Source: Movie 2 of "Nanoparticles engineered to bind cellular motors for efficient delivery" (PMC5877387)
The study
The authors attach short viral peptide sequences that bind dynein, a microtubule motor protein, to small gold nanoparticles (core about 2.8 nm). They add these to cultured mammalian cells and examine uptake, distribution and movement. A peptide that does not bind dynein serves as control.

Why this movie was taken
It follows nanoparticles inside living cells by time-lapse confocal microscopy. The caption gives Vero cells (monkey kidney epithelium) incubated for 1.5 h with 0.2 mg/ml Au@DynPro, particles carrying an African swine fever virus p54 peptide and an octa-arginine tail. Red is the dye TAMRA on the peptide; the grey image appears to be transmitted light. Single panel; a black arrowhead is unexplained. The printed clock runs from 0 to 14 min 22.7 s over 80 frames, about 11 s apart. The caption instead says 40 s, so the match of caption to file is not certain. Scale bar 7.5 µm.

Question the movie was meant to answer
Do the nanoparticles move inside the cell, and if so, where and along what kind of paths?

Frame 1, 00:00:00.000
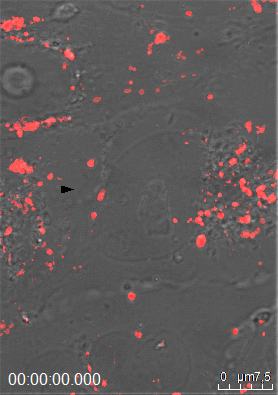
These Vero cells have already taken up Au@DynPro, and the TAMRA-labelled peptide is concentrated in discrete cytoplasmic bodies. The octa-arginine tail is known to bind cell-surface heparan sulfate and promote endocytosis. The p54 sequence can bind dynein, which walks toward microtubule minus ends, usually gathered at a centrosome near the nucleus. Endosomes also recruit dynein through their own adaptors, and kinesins pull them outward. The movie can therefore show whether cargo moves and along what paths, but motion alone would not prove that the peptide engages the motor, especially if it is sealed inside a vesicle.

The central cell's large oval nucleus, with an irregular body that is probably a nucleolus, is almost free of labelled bodies; one spot over it may lie above or below. Beside it, organelle-rich, granular cytoplasm holds a dense crowd of labelled bodies, perhaps the pericentrosomal region, though no microtubule or centrosome marker confirms this. A few more lie along the opposite nuclear edge, near the arrowhead. Bodies range from about 0.3 µm to over 1 µm across, with a median near 0.55 µm, far larger than a 2.8 nm core, so each probably represents many particles in endosomes or lysosomes, or an aggregate. TAMRA reports peptide, not gold itself, and the display carries no weak signal outside the bodies, so diffuse peptide in cytoplasm or nucleus cannot be ruled out. Neighbouring cells contain similar clusters and rows, but one frame cannot reveal transport.

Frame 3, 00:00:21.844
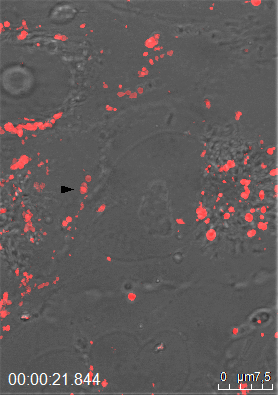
The labelled bodies are moving within the cytoplasm, while the cell's nucleus and probable nucleolus hold still, so neither stage drift nor whole-cell movement explains it. The large body at the nuclear side of the granular region shifts about 1.5 µm over 22 s, and its smaller neighbours regroup into different clumps. Near the arrowhead, the bodies along the nuclear edge rearrange at each time point. Endosomes pulled by motors can cover several micrometres in 11 s, so many cannot be matched between frames, and some may leave or enter the focal plane.

One body about 1 µm across, just below the nucleus, barely moves, probably because it is tethered or outside the cell; a second, about 5 µm farther away, is gone from its place within 11 s, so stillness there is not general. In the upper-left cell, the row hugging the nuclear edge persists as its members shift, and a chain forms above the central nucleus. Such rows could follow microtubules or just narrow cytoplasmic spaces. No overall inward flow is evident, so motors of both polarities, or local jostling, remain possible.

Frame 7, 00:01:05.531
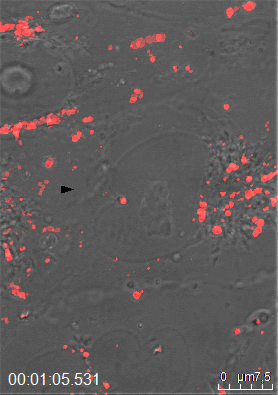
The cells handle their labelled cargo at very different rates, and some of it follows fairly directed paths. The body at the nuclear edge beside the arrowhead moves about 3 µm inward over the central nucleus, most of it in the first 22 s, then nearly stalls. A small round structure in transmitted light comes to lie beside it, consistent with a vesicle passing above or below the nucleus rather than entering it. Run-then-pause movement is typical of motor-driven endosomes, though dynein is not shown here.

The arrowhead column shifts along a faint strip, probably a cell border, and by 65 s has emptied; its bodies may belong to the neighbouring cell. In the upper-left cell, the perinuclear row compacts, then extends about 3 µm along the nuclear edge. Above the central nucleus, bodies line up in a new row, suggesting a shared track or channel.

In the granular region, the largest body creeps only about 1 µm, away from the nucleus, so transport is not uniformly inward.

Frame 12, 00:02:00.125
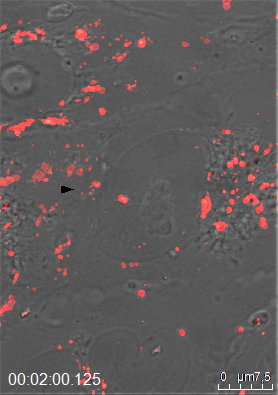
The cells keep shuttling labelled endosomes along recurring routes, but individual groupings last only seconds. In the upper-left cell, the row at the lower nuclear edge stays put while bodies appear along the granular strip beyond its tip; by 120 s the row has split. Persistent occupancy with changing members suggests a corridor, perhaps microtubules squeezed between nucleus and cell border. The row above the central nucleus, by contrast, broke up within 11 s, so it is weak evidence for a lasting track. One large body there creeps steadily about 2.9 µm away from the upper-left nucleus between 76 and 120 s, roughly 0.07 µm/s and far below typical motor-run speed, perhaps through brief runs or opposing motors.

The stalled body over the central nucleus resolves into two, about 1.7 µm apart at most, then rejoins, which fits neighbouring vesicles or fission and fusion. Bodies reoccupy the strip beside the arrowhead. The granular region stays crowded, its largest body shifting only about 0.8 µm, with no clear net inward gain.

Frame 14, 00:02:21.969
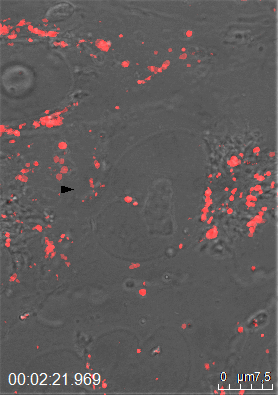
The cells continue to sort their endosomes into nuclear-edge tracks, and two apparently single bodies turn out to be composite. In the central cell, the elongated mass at the nuclear edge of the granular region loosens into a string of smaller bodies about 4 µm long. It was therefore probably a cluster of vesicles rather than one large peptide aggregate. A large body just below moves about 0.7 µm per time point toward the nuclear edge, a slow inward creep that could be weak motor pulling or crowding. The pair over the nucleus stays resolved with similar spacing at two successive time points, favouring two neighbouring vesicles over repeated fission and fusion.

In the upper-left cell, single bodies trail beyond the perinuclear row, then the row thickens and its tail bends along the granular strip. This strengthens the corridor idea, although without a microtubule label, confinement by the nucleus remains possible. Isolated bodies below the central nucleus barely move, and no cell-wide inward flow appears.

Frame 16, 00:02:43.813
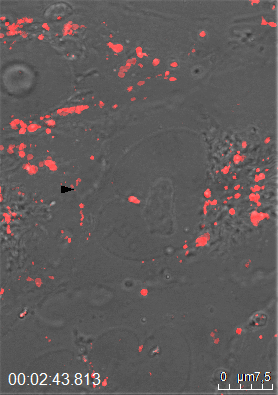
The upper-left cell now gives the clearest sign of cargo moving along a corridor. The compact perinuclear clump advances along the granular strip past its nucleus, and by 163 s an elongated file about 4.5 µm long lies there, centred roughly 3 µm farther on, while other bodies occupy the edge behind. Vesicles stringing out along one axis fits several endosomes sharing a microtubule bundle, although a narrow channel could also align them. This movement is outward along the nuclear edge, not an obvious inward, dynein-like run. A large body above, nearer the nucleus than the one that crept outward earlier and so probably a different one, also creeps about 1.8 µm away from that nucleus.

In the central cell, the large body at the lower edge of the granular region holds still for 11 s, then shifts about 1.6 µm along the nuclear rim. Such pause-then-move behaviour suggests intermittent motor pulling more than steady crowding. The string above it thins. The pair over the nucleus closes into contact, but close apposition cannot be told from fusion here.

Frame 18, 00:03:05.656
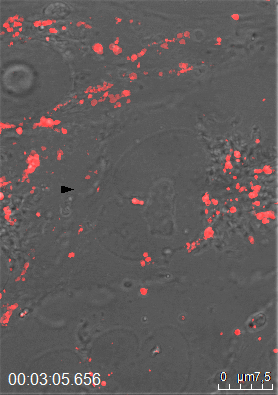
The upper-left cell spreads its labelled endosomes into narrow files running from the nuclear edge into the cytoplasm beyond. The dense file seen at 163 s is gone 11 s later, with bodies bunched behind it and others farther out; by 185 s a thin string leads to two roughly parallel rows, with more lines beyond. Parallel files suggest several microtubule tracks, probably with kinesin and dynein both contributing, though narrow cytoplasmic channels remain possible. Earlier I read the file as an advancing clump, but its rapid loss leaves turnover of different bodies equally plausible. Bodies also realign above the central nucleus, strengthening the case for a lasting track there. The large body that crept outward now appears about 3 µm closer to the upper-left nucleus, then stalls: a reversal, if it is the same one.

In the central cell, the large body at the nuclear rim pauses, then moves about 1.3 µm toward the granular region, while small bodies regroup along the lower rim. The pair over the nucleus stays in contact.

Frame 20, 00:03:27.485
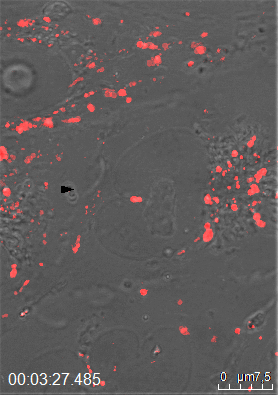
The cells keep the same routes in use while the endosomes on them change. In the upper-left cell, the parallel files beyond the nucleus empty within 11 s, leaving a sparse line of bodies, then refill by 207 s as others line up around the far end of the nucleus. A dense cluster at the lower nuclear edge stays put as its neighbours merge into a row, then separate, so it may be a waypoint where endosomes pause. Repeated emptying and refilling supports lasting tracks, probably microtubules, without showing net direction.

Beside the arrowhead, a round organelle seen in transmitted light, with little or no TAMRA, advances steadily about 2.5 µm in 22 s. The cell therefore seems able to move organelles without visible peptide, so labelled movement alone cannot be credited to the p54 sequence.

In the central cell, the large rim body and the pair over the nucleus barely move, while the small cluster below the nucleus disappears, by transport or loss of focus.

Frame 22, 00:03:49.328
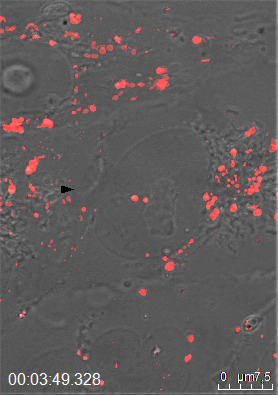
The central cell now sends its large rim endosome, or cluster of endosomes, on the clearest directed run so far, after about 20 s of near-standstill. At 218 s the labelled cargo is drawn out into a file nearly 7 µm long hugging the lower nuclear edge. By 229 s a compact body sits about 7 µm from the starting point, with smaller bodies strung out behind it. If it is the same body, it averages about 0.3 µm/s, compatible with motor transport along microtubules curving around the nucleus; movement during the slow scan may exaggerate the stretching. The run leads away from the granular region, so if the centrosome lies there, kinesin is a likelier driver than dynein.

The pair over the nucleus separates to about 1.5 µm, so its contact was not lasting fusion. In the upper-left cell, the perinuclear row becomes continuous, then splits around a persistent cluster, supporting the waypoint idea, while small bodies newly line the nucleus's far end.

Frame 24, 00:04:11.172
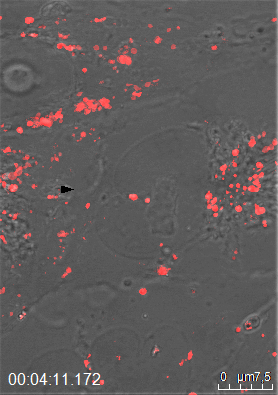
The upper-left cell now appears to draw endosomes back along its corridor toward the nucleus. Bodies spread in the cytoplasm beyond the nucleus at 229 s thin out as a group forms nearer the nuclear edge; by 251 s a dense file about 5 µm long sits there, with few bodies farther out. This inward shift of roughly 3 µm per time point would suit dynein if minus ends lie near the nucleus, but individual bodies cannot be matched, and some may have come from the perinuclear row. That row fills in and then opens slightly around its waypoint cluster, which remains occupied.

In the central cell, the large rim endosome continues about 3 µm along the lower nuclear edge, then backs up about 2 µm. If it is one body, the reversal suggests opposing motors share the cargo, so the earlier run was not committed outward transport. The pair over the nucleus stays about 2 µm apart, and the granular region shows no net gain.

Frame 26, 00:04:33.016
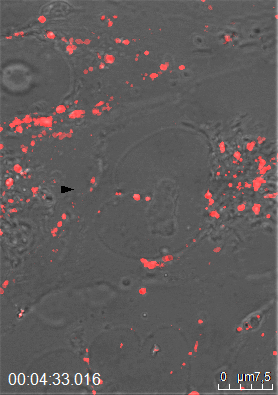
The upper-left cell carries its dense endosome group farther back along the nuclear edge, extending the inward shift. By 262 s the outer file has thinned while the perinuclear clump has thickened to about 5 µm long; by 273 s that clump has spread backward along the nucleus, leaving three separate groups along the corridor. This ordered loss and gain favours transfer along a shared track over random turnover, though individual bodies remain unmatched. Dynein could drive it, but whether through the peptide or endosomal adaptors is unknown.

In the central cell, the rim endosome, or cluster, edges about 0.8 µm toward the granular region, then draws out into a file about 4.5 µm long, its bulk displaced roughly 2.5 µm the other way. Another reversal fits opposing motors on one cluster. Small bodies now dot the rim between it and the granular region, suggesting a connecting track. Over the nucleus, the pair barely moves, but a small body appears in line behind it, perhaps following the same route inward from the arrowhead side.

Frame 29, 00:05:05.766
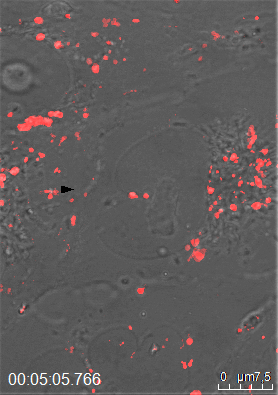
The central cell now sends its rim endosome cluster back toward the granular region. The cluster compacts almost in place by 284 s, then covers about 3 µm in each of the next two time points, hugging the nuclear edge and stopping beside that region, with smaller bodies alongside. At roughly 0.3 µm/s, it matches the earlier outward run over much of the same path. This strengthens the case for one two-way track, with dynein a plausible driver inward if minus ends gather there, although TAMRA cannot show whether peptide or endosomal adaptors recruit it.

In the upper-left cell, the corridor refills by 284 s as a forked file about 8 µm long, suggesting diverging microtubules. It breaks into small bodies, then leaves a compact 5 µm clump at the waypoint by 306 s. The inward shift I described was therefore one phase of back-and-forth traffic.

The pair over the nucleus barely moves, and the small body I suggested was following it is gone within 11 s.

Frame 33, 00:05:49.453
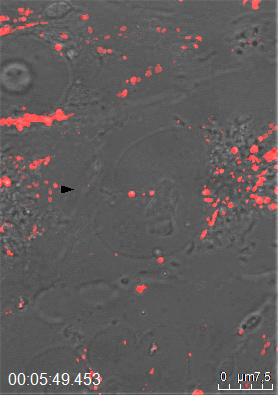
The central cell divides its rim endosome cluster between two opposite directions on the same nuclear-edge route. The cluster first moves about 2 µm toward the granular region. By 328 s it has separated into two elongated bodies, which pull about 5 µm apart over the next 11 s. One part joins a file along the granular border. By 349 s a smaller compact body lies about 4 µm farther along the lower nuclear rim, possibly a fragment of the other part. Splitting fits neighbouring vesicles driven separately, probably by dynein and kinesin on antiparallel or shared microtubules, so the earlier return was not final delivery.

In the upper-left cell, the perinuclear clump fills into a nearly continuous row about 10 µm long, strengthening the corridor idea. A diagonal file of about 6 µm re-forms above the central nucleus. Over that nucleus, one member of the pair steps about 1 µm away while its partner stays put, further evidence that they are separate vesicles.

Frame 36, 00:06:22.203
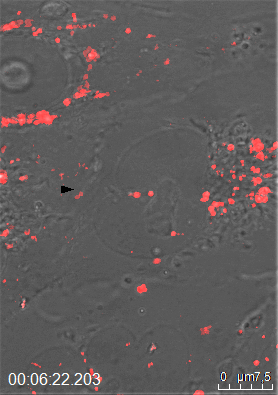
The upper-left cell now links its nuclear-edge corridor to the outer diagonal route, then diverts cargo onto a branch. Labelled endosomes push beyond the perinuclear row by 360 s, and by 371 s beads nearly bridge it to the diagonal file, tracing a path almost 19 µm long. Within 11 s the diagonal file is largely gone; a chain instead curves around the nucleus's end toward a large cluster, with a short arm pointing outward. This suggests intersecting microtubules where cargo may switch tracks, though unmatched bodies leave separate arrivals possible. The diagonal file, which I placed above the central nucleus, therefore probably belongs to this cell's network.

In the central cell, the file on the granular border retracts about 3 µm and clumps there, while small bodies appear over the lower nucleus and seem to step inward, then stall. They may be fragments left by the split, passing above or below the nucleus. The pair narrows to 1.5 µm, then reopens without merging.

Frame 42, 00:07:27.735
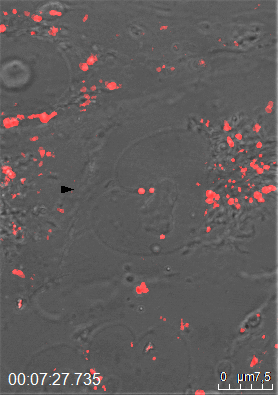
The cells alternate between parking labelled endosomes at fixed sites and sending them along familiar routes. In the upper-left cell, the curved chain breaks up within 22 s, yet the diagonal route refills by 426 s, stretches into a beaded line about 13 µm long, then splits into short rows by 448 s. The perinuclear waypoint stays occupied throughout, supporting lasting tracks, probably microtubules, with changing cargo.

In the central cell, a lower-rim body apparently moves about 3 µm toward the granular region in 11 s, then can no longer be followed. The cluster at that region's nuclear edge remains for the whole 65 s, so it may be docked or crowded there. Deeper in, large clumps loosen into scattered bodies, again fitting vesicle groups rather than solid aggregates.

Over the nucleus, one body waits about 30 s, steps roughly 1.5 µm, then stalls, while the neighbouring pair barely moves. This local start-and-stop suggests intermittent motor attachment or release from a tether, but does not identify dynein.

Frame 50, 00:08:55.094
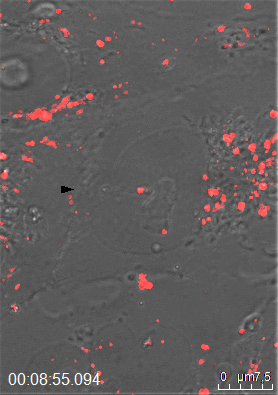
The upper-left cell now sends labelled endosomes outward over its longest route so far, while one large endosome, or tight cluster, stays anchored within about 0.4 µm beside the nucleus. At 470 s a thin string of small bodies runs about 20 µm from just beyond the anchor to a patch of granular organelles far out in the cytoplasm; it is gone 11 s later. The patch's organelles were visible before they carried much TAMRA, and their labelled area rises from about 0.6 µm² at 448 s to 2.5 µm² at 535 s, suggesting delivery rather than a focus change alone. The corridor beads out again to about 15 µm at 491 s, breaks up, and re-forms to about 11 µm by 535 s. Small bodies passing stationary cargo fits tethering or balanced motors beside shared microtubules.

Below the central nucleus, the stationary body seen at the start has become a growing cluster, from about 1.9 to 3.0 µm², so some cargo is retained there, inside or on the cell.

In the central cell, the cluster I called docked at the granular region's nuclear edge loosens, so it was probably only paused. Over the nucleus, one of the pair fades by 491 s and the other dims, then brightens nearby, while a neighbour stays visible; local vertical movement is likelier than overall focus drift.

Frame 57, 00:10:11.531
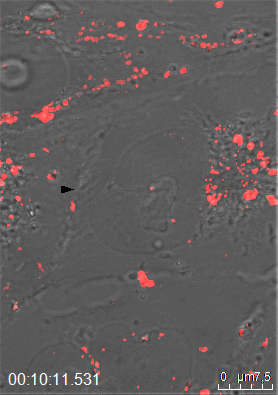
The upper-left cell links its nuclear-edge corridor to the granular organelle patch far out in its cytoplasm, and labelled cargo keeps collecting there, while the anchored endosome, or cluster, stays at the nuclear edge. At 579 s an interrupted trail of beads spans about 30 µm from the anchor to the patch, whose labelled area edges up from about 2.5 µm² at 535 s to between 3 and 4 µm² at about 600 s. The inner corridor breaks into separate clumps by about 590 s, and by 611 s a line of small beads reaches roughly 20 µm beyond the anchor, as others line a second path, about 7 µm long, beyond the nucleus's far side. Rows re-forming on the same paths suggest a lasting branched microtubule network. A net gain at the outer end would suit kinesin-driven delivery, although most bodies cannot be matched, so direction is inferred.

In the left-hand neighbour, bodies bunch beside its granular cytoplasm by 557 s, string outward 11 s later, then disperse.

Over the central nucleus, one body creeps about 1.5 µm farther inward by 568 s and stalls. Another then steps a similar distance within 22 s. The probable nucleolus holds still, so these are independent movements, perhaps brief motor pulls on vesicles above or below the nucleus.

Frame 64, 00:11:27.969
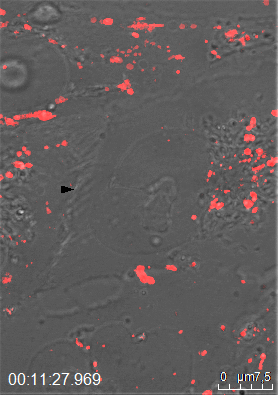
The central cell sends a labelled endosome, or small cluster, out of the granular region and then partly draws it back. A body separates from the cluster at that region's nuclear edge, travels about 2 µm farther along the nuclear rim by 655 s, nearly stalls for 22 s, then retraces about 1.6 µm. This again fits opposing motors on a two-way track, not one-way dynein transport.

In the upper-left cell, the anchored endosome holds position while a bead line at 633 s runs from the nuclear edge toward the outer organelle patch. The inner corridor empties by 655 s, beads line the outer route again at 666 s, and by 688 s cargo lies behind the anchor and at the far end of the largely bare granular strip. The labelled area at the patch rises from about 3.3 to 5 µm², so repeated filling and emptying of the route now ends in net outward gain.

Beside the arrowhead, a body creeps, then steps about 2 µm toward the left-hand neighbour's granular cytoplasm, supporting my guess that this cargo belongs to that cell.

The cluster below the central nucleus grows to about 3.9 µm² and then levels off, and small bodies appear along the faint border beside it. Two bodies over the central nucleus fade while the probable nucleolus stays visible; vertical movement or bleaching below the display cutoff could explain this.

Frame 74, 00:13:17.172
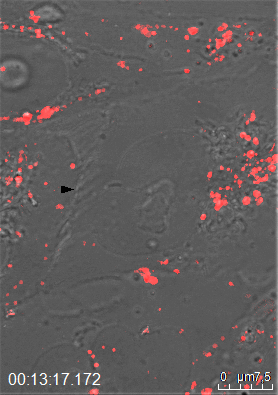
The central cell remodels unlabelled organelles as well as moving its peptide-loaded endosomes. At the granular region's margin nearest the upper-left cell's outer routes, rod-like structures without TAMRA spread into a fan by 743–764 s, then regroup as shorter rods by 797 s. They are probably mitochondria, and a slight focus change could exaggerate their reshaping. Microtubule motors commonly move mitochondria, so transport machinery need not involve the peptide. The body at the nuclear rim shifts about 1 µm in 22 s, then nearly stalls.

In the upper-left cell, the anchored endosome holds while its granular strip, largely bare until 743 s, carries a beaded line at 775 s, is bare again 11 s later, and at 797 s carries another reaching about 9 µm beyond the anchor. Farther out, bodies form a straight row about 8 µm long at 775 s, which thins to a few within 22 s, again showing routes outlasting traffic. The outer organelle patch keeps gaining label, from about 5 to 7.7 µm², in large bodies packed among its granules.

Beside the arrowhead, one body moves about 2.1 µm in 22 s, pauses for about 30 s, then shifts again, while another nearly stays put.

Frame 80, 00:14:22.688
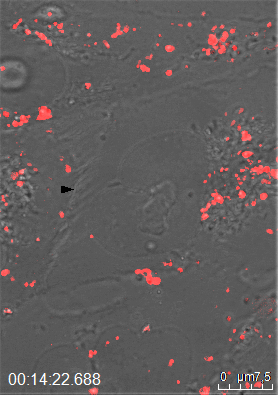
The upper-left cell clears its nuclear-edge corridor again while the outer organelle patch becomes its most heavily loaded outlying site. The beaded line beyond the anchored endosome is largely gone by 819 s, and the cargo behind it stays packed, then breaks into separate groups by 862 s. Labelled bodies align for one time point, at 841 s, into a curved chain about 10 µm long leading to the patch, then separate within 11 s. This suggests vesicles briefly sharing a curved microtubule track, although their direction cannot be read from one frame. The patch now holds about 9 µm² of label, against less than 1 µm² in the first two minutes.

In the central cell, clumped endosomes at the granular region's margin loosen into a short arc by 852 s, and small bodies reach a few micrometres farther out by 862 s. The rim cluster ends nearly where it began, and the cluster below the nucleus holds still, arguing against drift.

Over the whole movie, labelled cargo moves two ways along recurring cytoplasmic routes. The upper-left cell's nuclear-edge row shows no lasting gain and the central granular region loses a little, so the clear net gains are at the outer patch and below the central nucleus. Endosomes carried by opposing motors best explain the motion, with kinesin perhaps favoured on the outer route; whether p54 peptide recruits dynein remains untested here.

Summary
These Vero cells hold TAMRA-labelled peptide in cytoplasmic bodies from the first frame, so uptake came before the movie. Most bodies are probably endosomes or lysosomes, or clusters of them. The cells move this cargo intermittently in both directions, most likely by dynein and kinesin on microtubules, though neither motors nor tracks are labelled.

In the upper-left cell, the nuclear-edge corridor repeatedly fills, empties and refills past a body that stays anchored, within about 1 µm, from about 370 s onward. A dense file lies beyond the waypoint at 163 s, cargo shifts back toward the nucleus at 251–273 s, and beads reach the outer diagonal route at 371 s. At 470 s and 579 s bead trails 20–30 µm long reach an outer patch of granular organelles, whose labelled area climbs from under 1 µm² before about 460 s (apart from brief visits) to about 9 µm² by 862 s.

In the central cell, a cluster on the nuclear rim runs outward about 7 µm at 218–229 s, returns toward the granular region by 306 s, and splits by 328–339 s. Other bodies pause or stay put for minutes, and a fixed site below the nucleus grows about fourfold.

No lasting gathering at nuclei is evident. The display shows no weak TAMRA, so diffuse peptide in nuclei or cytoplasm cannot be judged.

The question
Partly. Peptide-labelled cargo clearly moves inside the cells: it travels in the cytoplasm, often along nuclear edges and recurring straight, curved or branched routes, with runs, pauses and reversals. The rim sequence from 218 to 339 s and the upper-left corridor at 163, 251–273, 371, 470 and 579 s show this best. Purified dynein and kinesin-3 on one vesicle are enough to produce runs, pauses and reversals (PMC10662051).

At 11 s per frame most bodies cannot be matched, so speeds and directions are uncertain. TAMRA reports peptide, not gold, and the bodies are far larger than single particles. The movie shows neither microtubules nor dynein, and includes no control peptide, so it cannot show that p54 drives movement. Ordinary endosomal motors would suffice.

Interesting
1. The outer organelle patch gains label while the nuclear-edge row shows no net gain, the opposite of what a dynein-dominated cargo should do if minus ends lie near the nucleus. Kinesins are known to carry lysosomes outward (PMC9452499). The gain is fairly certain, because the granules are in view before the label arrives; arrival from outside the field or plane could contribute. Test with lysosome and microtubule markers, z-stacks, fast tracking and kinesin knockdown.

2. The site below the central nucleus holds one body about 1 µm across until about 340 s, grows mainly between then and 655 s, and levels off as a cluster about 3.5 µm across. Endosomes may dock there, or particles may gather on the cell surface. The growth is fairly certain, but its cause is not. Test with z-stacks, a membrane dye and an extracellular TAMRA quencher.

3. The rim cluster travels both ways and then splits, so peptide-loaded cargo shows no evident inward bias. The peptide may be sealed inside vesicles, away from dynein. The reversals are fairly certain, the explanation speculative. Test with centrosome and microtubule labels, dynein inhibition, the control peptide and a membrane-rupture reporter such as galectin.

